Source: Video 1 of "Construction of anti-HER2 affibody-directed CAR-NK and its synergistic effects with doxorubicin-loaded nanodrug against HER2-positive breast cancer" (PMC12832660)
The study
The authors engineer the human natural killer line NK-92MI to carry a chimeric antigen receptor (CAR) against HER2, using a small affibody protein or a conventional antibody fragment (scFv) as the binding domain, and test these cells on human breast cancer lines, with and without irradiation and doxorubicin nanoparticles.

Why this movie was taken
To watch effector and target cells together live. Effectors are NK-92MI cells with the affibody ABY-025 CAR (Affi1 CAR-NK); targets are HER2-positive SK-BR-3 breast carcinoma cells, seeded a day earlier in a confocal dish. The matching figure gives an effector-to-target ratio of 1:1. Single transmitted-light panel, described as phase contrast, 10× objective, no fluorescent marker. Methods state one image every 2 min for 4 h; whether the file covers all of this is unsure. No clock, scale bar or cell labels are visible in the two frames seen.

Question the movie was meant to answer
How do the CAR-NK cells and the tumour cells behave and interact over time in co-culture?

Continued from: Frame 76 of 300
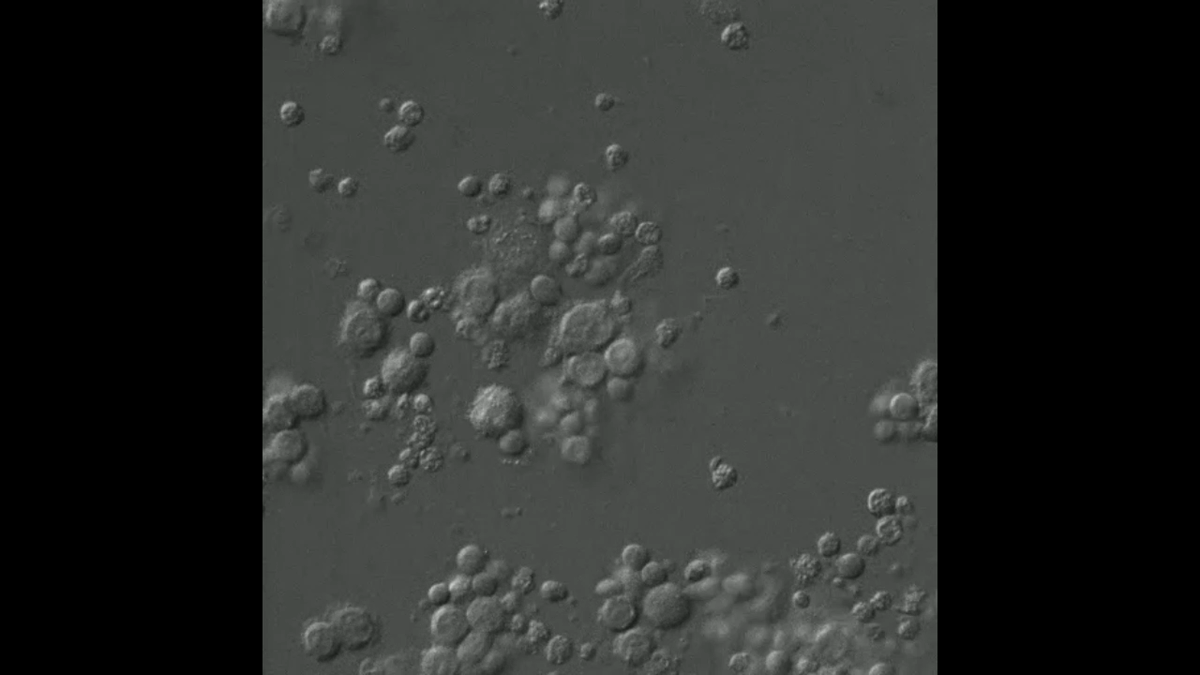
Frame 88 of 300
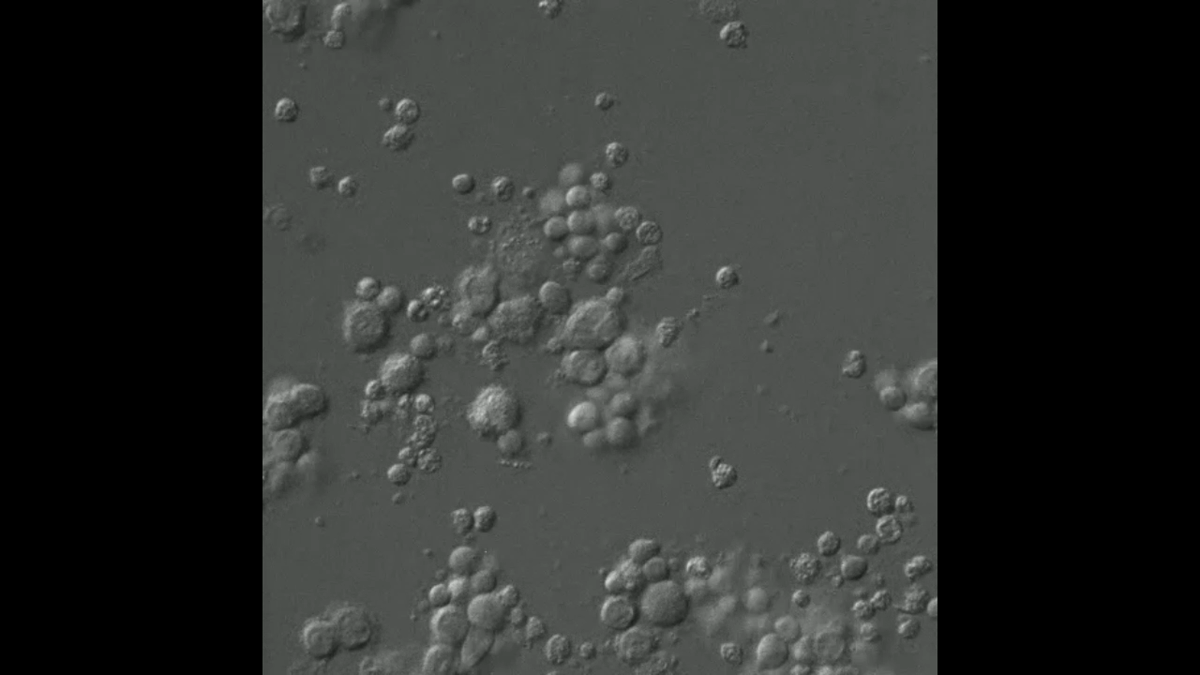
The killer rafts rearrange internally as well as swing. Beneath the smooth oval cell, the raft's terminal cell is joined by a second large sphere, and the loose string becomes a compact rosette under the two tumour neighbours. Flow and rotation into focus could explain much of this, but the cells stay together, so adhesion among NK cells probably lets them roll over one another without parting.

Near the lower-left group, two small granular bodies behave differently. One moves up and stops; the second follows steadily until they sit side by side, while other granular bodies nearby barely move. This favours crawling over bulk flow, so my assumption that coarse bodies are dying or dead may be wrong for some; they could be motile NK cells, though a local current remains possible.

The ghost and the compact ragged target persist without recovery, and the latter keeps its probable killer. The smooth oval cell retains a distinct boundary, arguing against rupture. I see no new lysis.

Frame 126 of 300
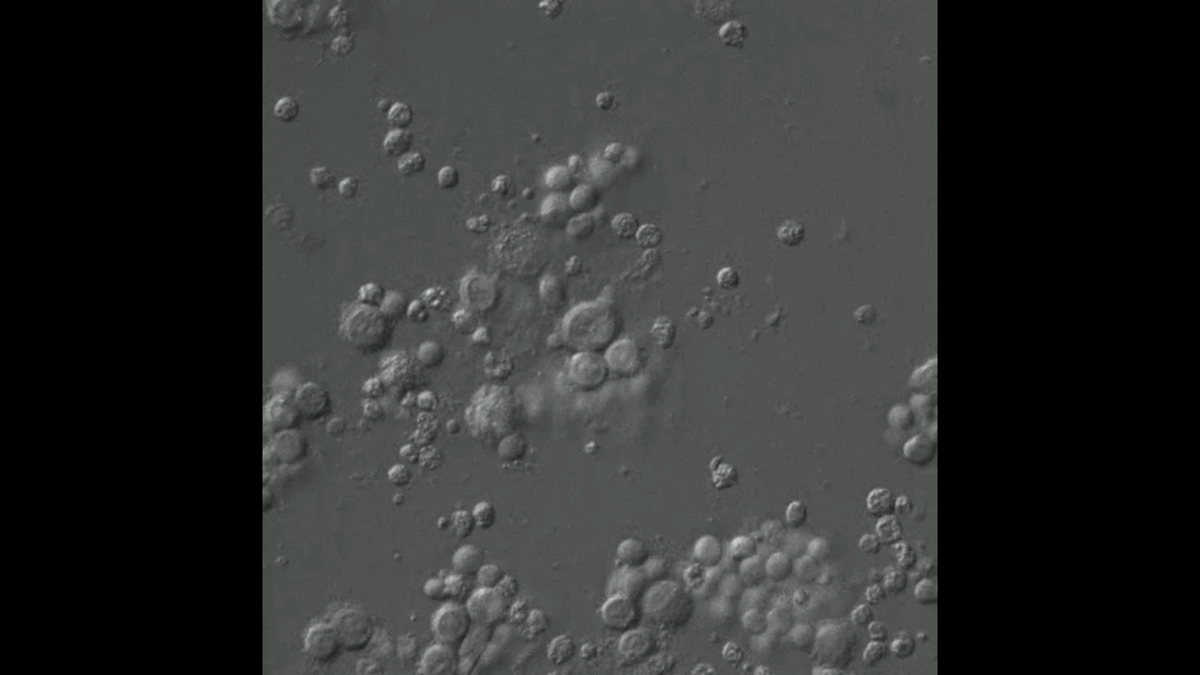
Another tumour cell now shows the two-stage course expected of lytic death. The coarse, contracted cell between the uppermost ghost and the smooth oval cell, probably the one that shrank earlier, holds its relief at first. It then softens and broadens, and rapidly flattens into a faint, grainy ghost while its neighbours stay crisp. Membrane rupture with loss of cytoplasm fits best, so its earlier stability was probably only a delay. Before this, the smooth round cell on its shoulder turned angular, then narrow. It may be a killer spreading on its target, but could itself be dying.

Two earlier suspects also worsen. The lower cell of the left-hand pair breaks into coarse lumps and loses its outline, making recovery unlikely. The large ragged target broadens and loses relief, perhaps swelling towards rupture, with its probable killer still at the lower edge. The smooth oval cell instead becomes rounder, with a clear inner ring, probably its nucleus, so early damage there looks less likely. Perforin and granzymes could explain the deaths, but without a no-killer control, spontaneous death remains possible.

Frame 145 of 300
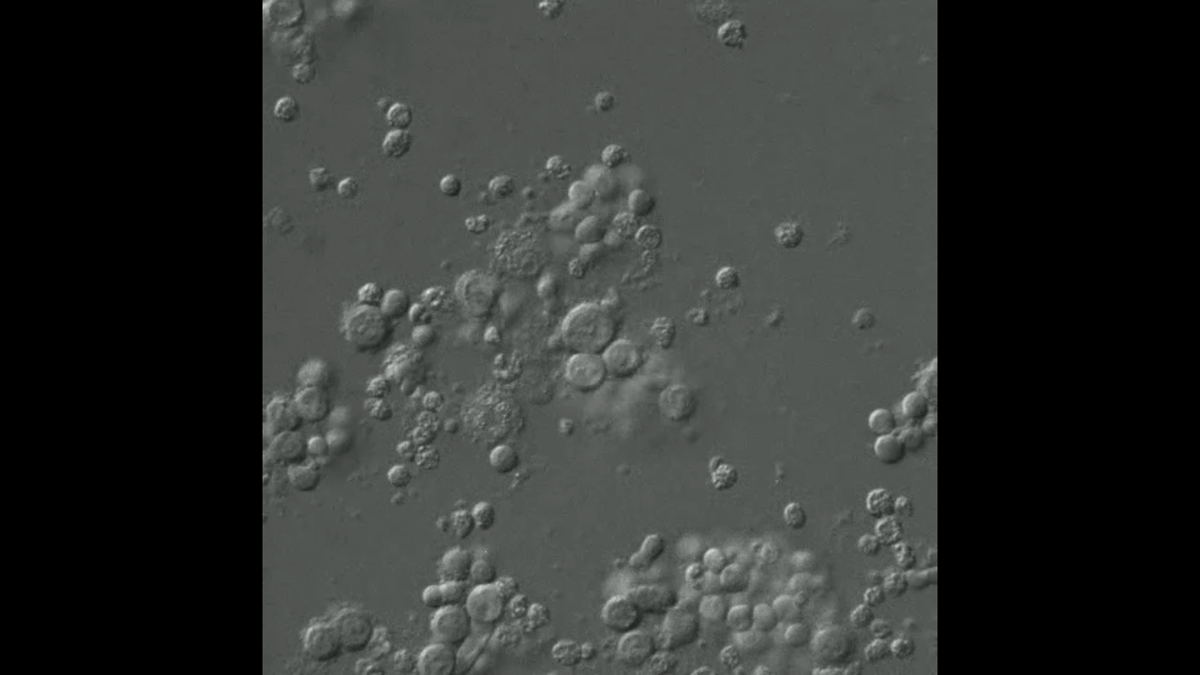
While one target completes its lysis, another tumour cell divides. In the lower central group, the large, round cell that had lost its nuclear outline elongates, pinches in the middle and splits into two daughters that move apart and begin to round up. This is mitosis and cytokinesis, so at least this tumour cell kept its machinery working despite killers and a dying neighbour close by.

The large ragged target follows the lytic course I suspected. It loses its remaining height early in the interval, then persists as a wide, faint, grainy ghost while the cells around it stay crisp. Its membrane has probably ruptured and let cytoplasm escape, leaving organelles and a nuclear remnant on the dish. The probable killer long held at its lower edge stays smooth and round, and a gap opens between them. That fits an NK cell releasing a dead target, although the collapsing margin could simply have withdrawn from it.

The narrow cell beside the second ghost switches repeatedly between oval, tailed and compact forms. This favours a motile killer over the dying cell I considered earlier.

The smooth oval cell and its two neighbours remain intact, so killing, if that is the cause, is uneven.

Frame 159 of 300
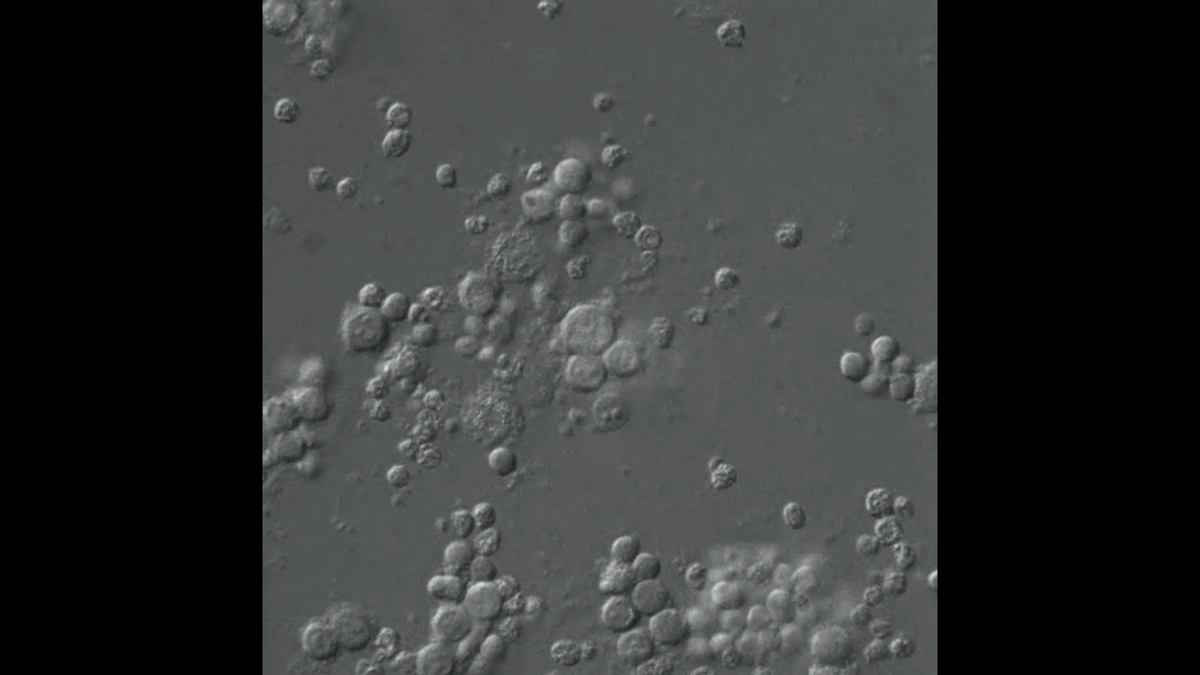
No new cell clearly lyses in this interval, and the recent division in the lower central group completes. Both daughters round up into smooth, sharply bounded cells, and a ring, probably the re-formed nucleus, becomes visible in the upper one, so they begin as healthy-looking targets. The small, smooth cell at the top of that group meanwhile stretches into an hourglass, sends out a process and rounds up again, as a motile NK cell would.

The raft beneath the smooth oval cell fades upward out of focus, while its ring-marked terminal cell swings beneath the two tumour neighbours, mostly in two late steps. Such jumps suggest flow and a tether more than steady crawling. The raft beside the uppermost ghost also thins from a cluster into a short column, through rotation or lost adhesion. Several small spheres settle into view under the coarse cell beside that ghost, perhaps killers reaching a fresh target, though contact alone proves little.

The smooth oval cell turns angular and loses its crisp inner ring, and its two neighbours soften too. Cytoskeletal or membrane damage could do this, but a simultaneous change in all three could also come from focus or the moving raft, so their health is less certain than I judged.

The three ghosts persist without recovery, supporting irreversible rupture.

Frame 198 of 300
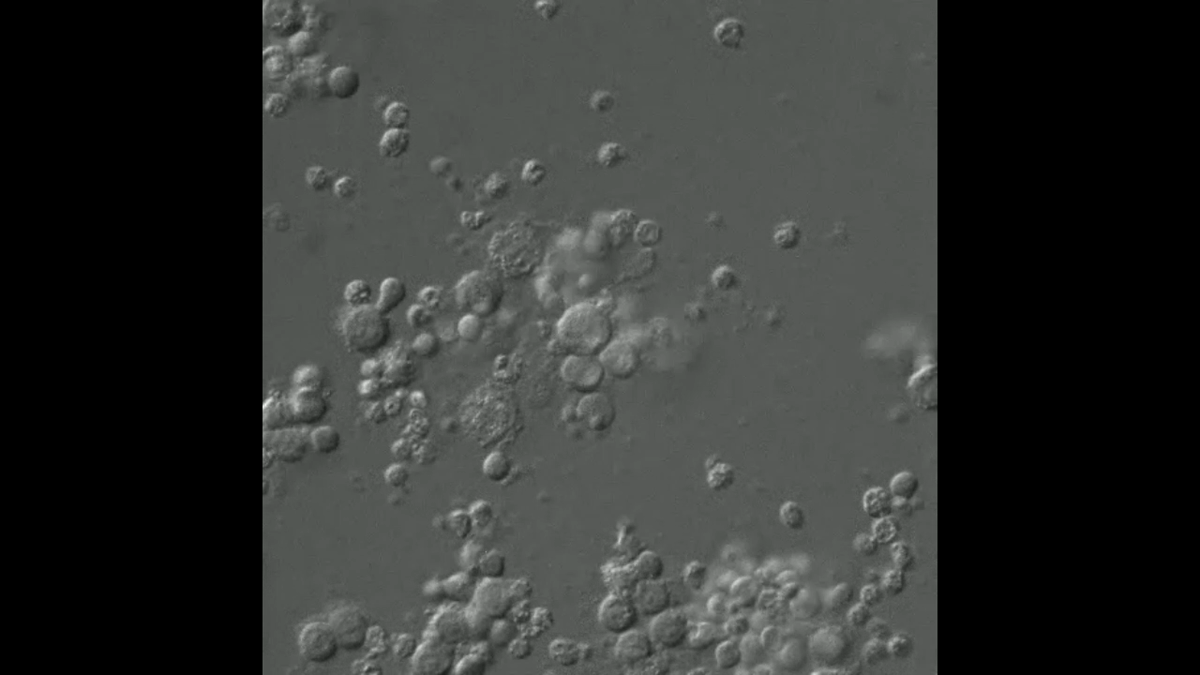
The most persistent engagement is now on the upper cell of the left-hand pair. The sphere on its edge becomes pear-shaped early and keeps its narrow base on the target while its body bends and lengthens. This is probably a killer holding on by an adhesive uropod, with actomyosin reshaping its body; CAR–HER2 binding could help anchor it. The target grows more evenly grainy but stays raised, so it is not clearly dying.

The cluster under the coarse cell beside the uppermost ghost thins to one or two spheres, showing that most of those contacts were brief. That target softens without flattening.

Trouble begins in the lower groups late in the interval. The small, smooth cell topping the lower central group becomes irregular, then in the latest image a narrow, lobed body in the same place. Blebbing, as in early apoptosis, is likelier than departure, because it stays attached; having stretched and rounded like an NK cell, it may be a killer. Below it, the upper daughter of the earlier division loses its smooth rim and turns ragged. In the lower-left group, the left-hand large cell also roughens at its margin.

The smooth oval cell and its neighbours keep distinct boundaries, weakening my suspicion of damage there. The ghosts do not recover, and no further large target has clearly lysed.

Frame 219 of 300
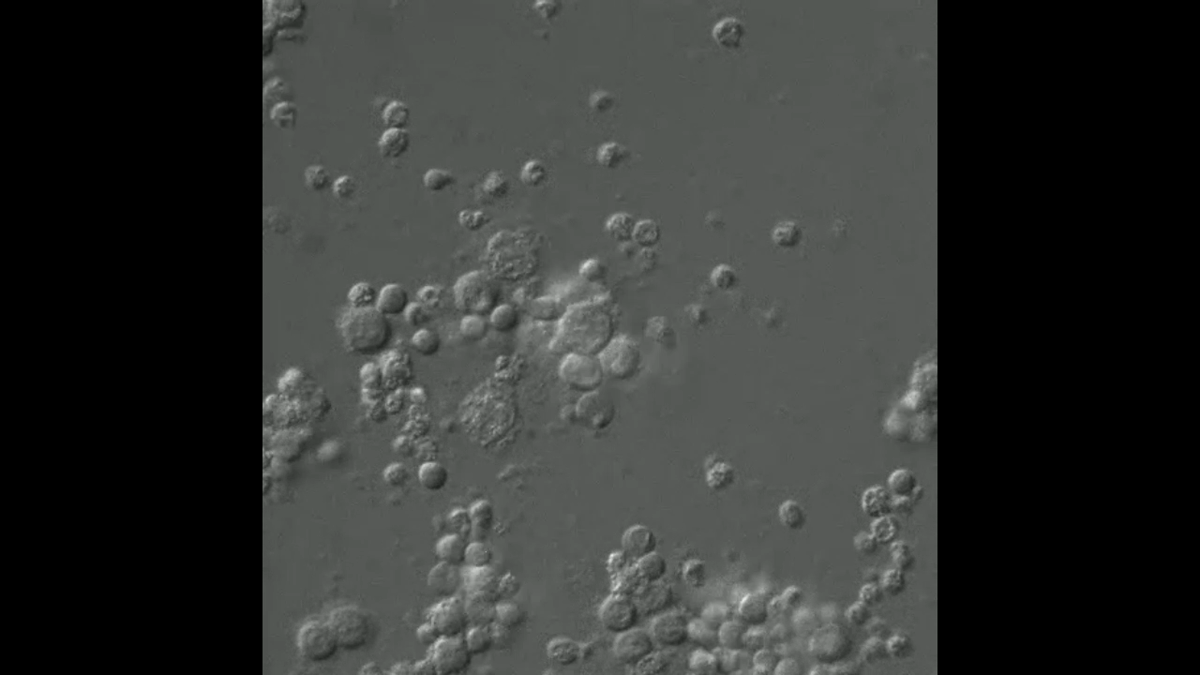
A wave of damage now reaches cells that had looked healthy. In the lower-left group, a lumpy cell balloons within one image into a wide, thin-walled disc; its outline then fades over a few images and leaves a granular, probably nuclear, remnant. That is the clearest swelling and rupture so far, as expected of lytic death. Beside it, two large, probable tumour cells contract into coarse balls. At the left edge, two more large cells become ragged and lose their smooth rims. Perforin and granzymes could explain this, but deaths clustered in time also fit declining culture conditions.

At the top of the lower central group, the lobed cell throws out small round blebs, then draws into one swollen sphere with an inner ring. Blebbing followed by swelling suggests apoptosis passing into secondary necrosis. This was probably a killer, so the casualties may include effectors. The upper daughter of the division shrinks and turns coarse.

Other killers stay active. The one at the large ragged ghost slides away early and docks against a nearby string of small granular bodies; crawling is likely, but a current could also have carried it. On the upper cell of the left-hand pair, the pear-shaped killer keeps its form for most of the interval, then rounds up without leaving, and the target stays raised.

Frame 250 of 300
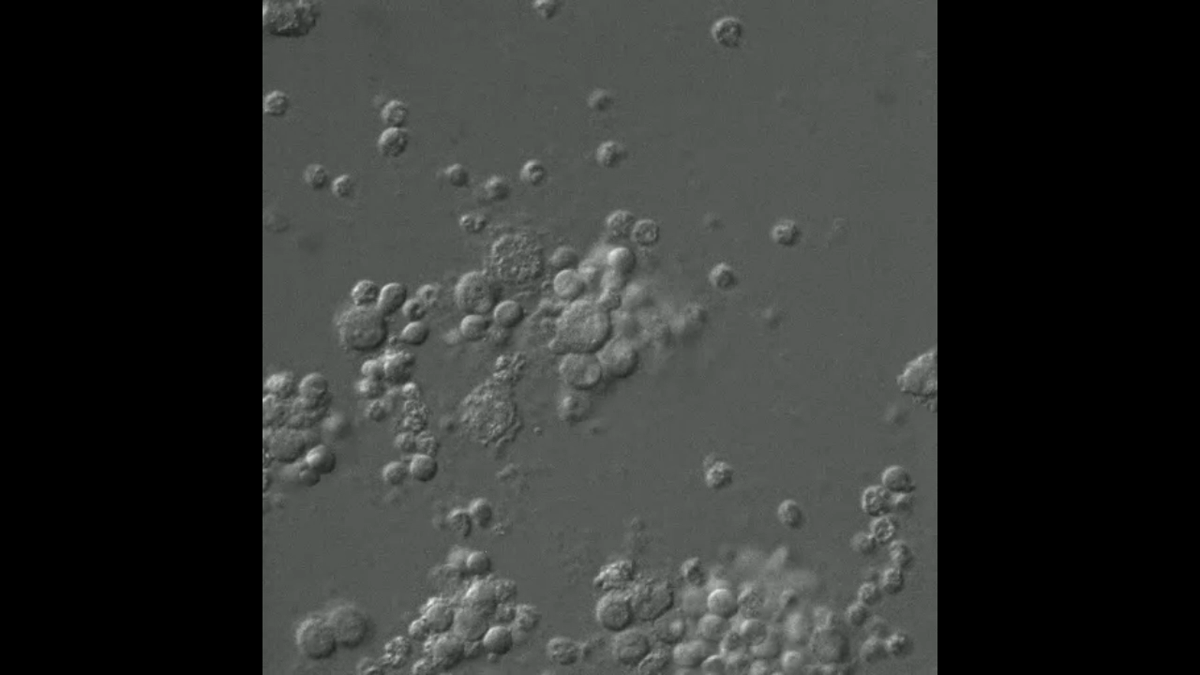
Death now completes in the lower central group. The swollen, ringed sphere at its top vanishes between one image and the next, leaving a faint residue in the same place that stays to the end of the interval. After its blebbing and swelling, rupture is far likelier than departure. The second small, smooth cell at its shoulder collapses into coarse material at almost the same time. Both had clung to tumour cells, so these are probably killers dying, perhaps through activation or attack by neighbours, though small tumour cells are not excluded. The two daughters of the earlier division also lose their smooth outlines, the upper one first, while the round tumour cell beside them keeps its rim. New division therefore did not protect them.

The lower-left group parts early from two small cells at its upper end; these stay behind while the group pulls back into a compact clump of coarse and round cells. The raft above the smooth oval tumour cell swings several spheres against its upper edge, giving probable killers new access. The target stays raised and sharply bounded, so these contacts have no visible lethal effect yet.

On the left-hand pair, the rounded killer stretches towards its target again, as if probing with repeated actomyosin contractions. The killer that left the ragged ghost stays docked at the granular string, changing shape; this supports a living, adherent cell.

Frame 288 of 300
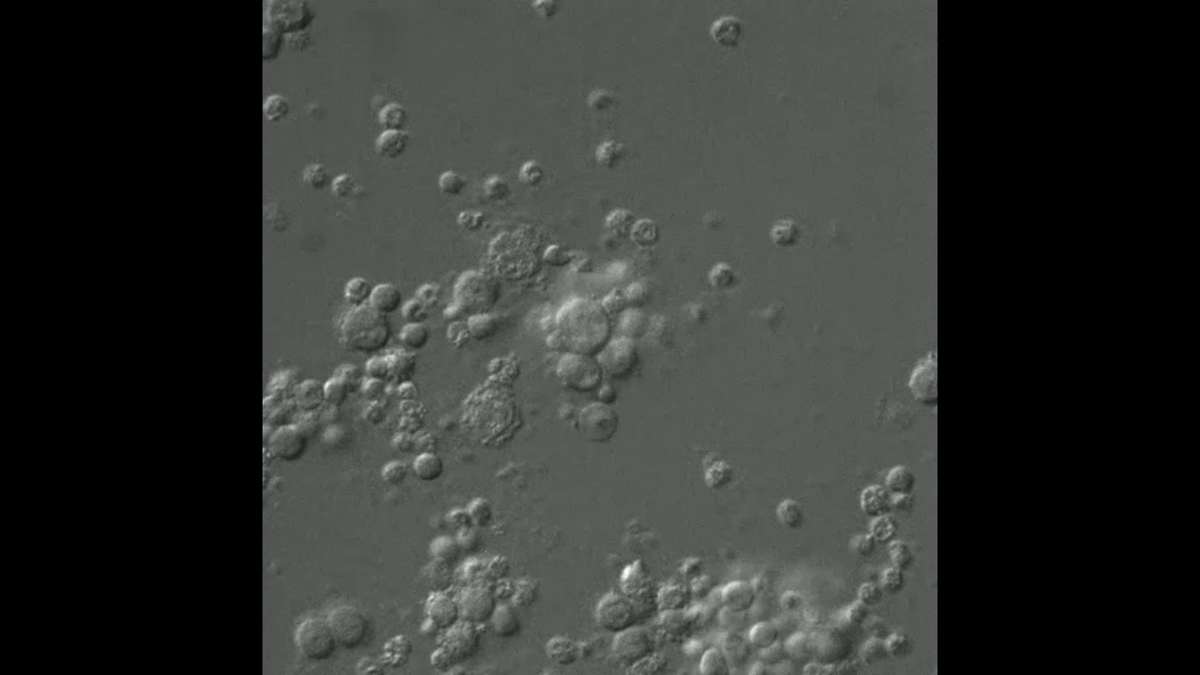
The smooth oval tumour cell survives its latest exposure to killers while the divided cell's daughters do not. In the lower central group, both daughters shrink midway through the interval into small, coarse, raised bodies and stay that way, consistent with apoptotic collapse. A compact, bright-edged, peaked body now tops the coarse remnant in that group, perhaps a contracting cell or one climbing over debris.

The raft that had reached the oval cell's upper edge lifts out of focus until mostly haze and a few spheres remain, while the target becomes rounder but stays raised and sharply bounded. Brief, flow-disturbed contact may leave too little time for an effective synapse, or this target may resist. Below it, the ring-marked cell repeatedly comes into view and fades near the same place, fitting a tethered cell tumbling in depth.

At the uppermost ghost, a small cell left behind by that raft tapers against the margin. It is probably a polarised killer, showing that these cells also adhere to dead targets. The killer on the left-hand pair rounds up again without detaching, and its target remains intact. The left-edge raft swings over towards the granular string.

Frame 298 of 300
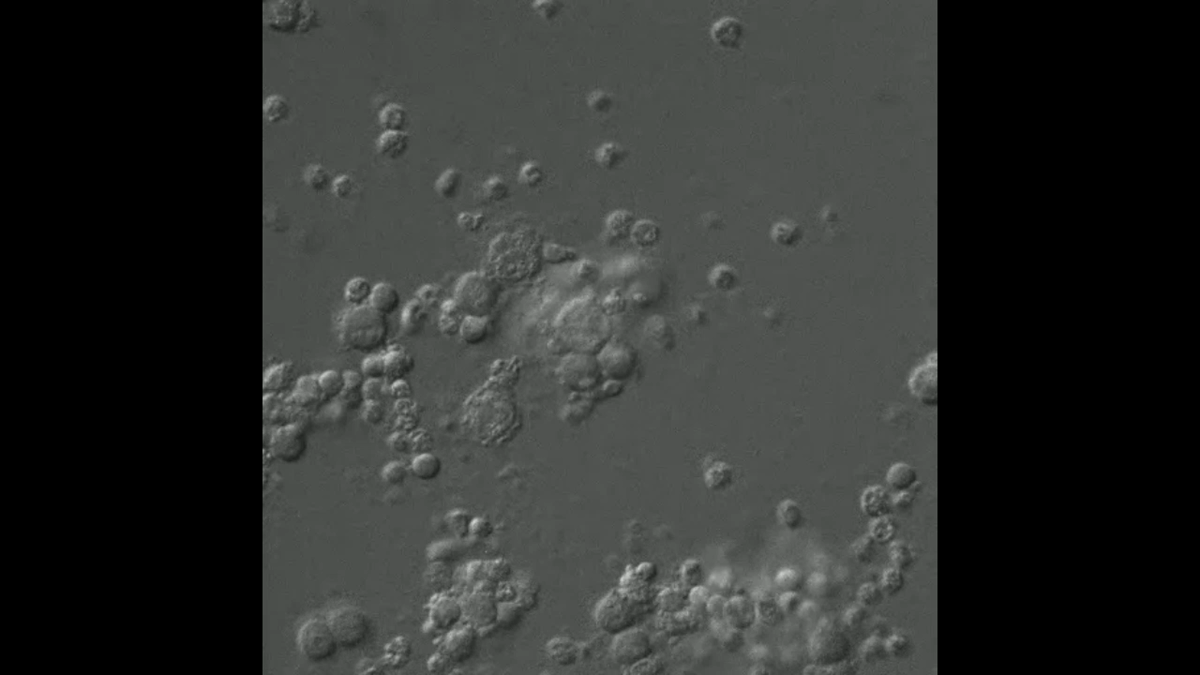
The killers keep probing and regrouping to the end, and the smooth oval tumour cell still resists. It stays raised, with a continuous rim, through the whole interval; only the raft hazing its upper side makes its surface look softer from image to image. Beneath its neighbours, the ring-marked cell fades from focus and small cells swing up against them late, giving new contacts of unknown effect.

Beside the left-hand pair, a round probable killer stretches and moves from the target's lower flank toward a small cell nearby, as a crawling NK cell would. The peaked body on the lower central group resolves late into at least two small rounded bodies, so it was probably overlapping cells, though fragmentation is possible. The collapsed daughters beneath it stay coarse and small, with no sign of recovery.

The ghosts persist beside intact targets. Killing by CAR-NK cells is plausible but uneven, and this movie alone cannot separate CAR-dependent death from other causes.

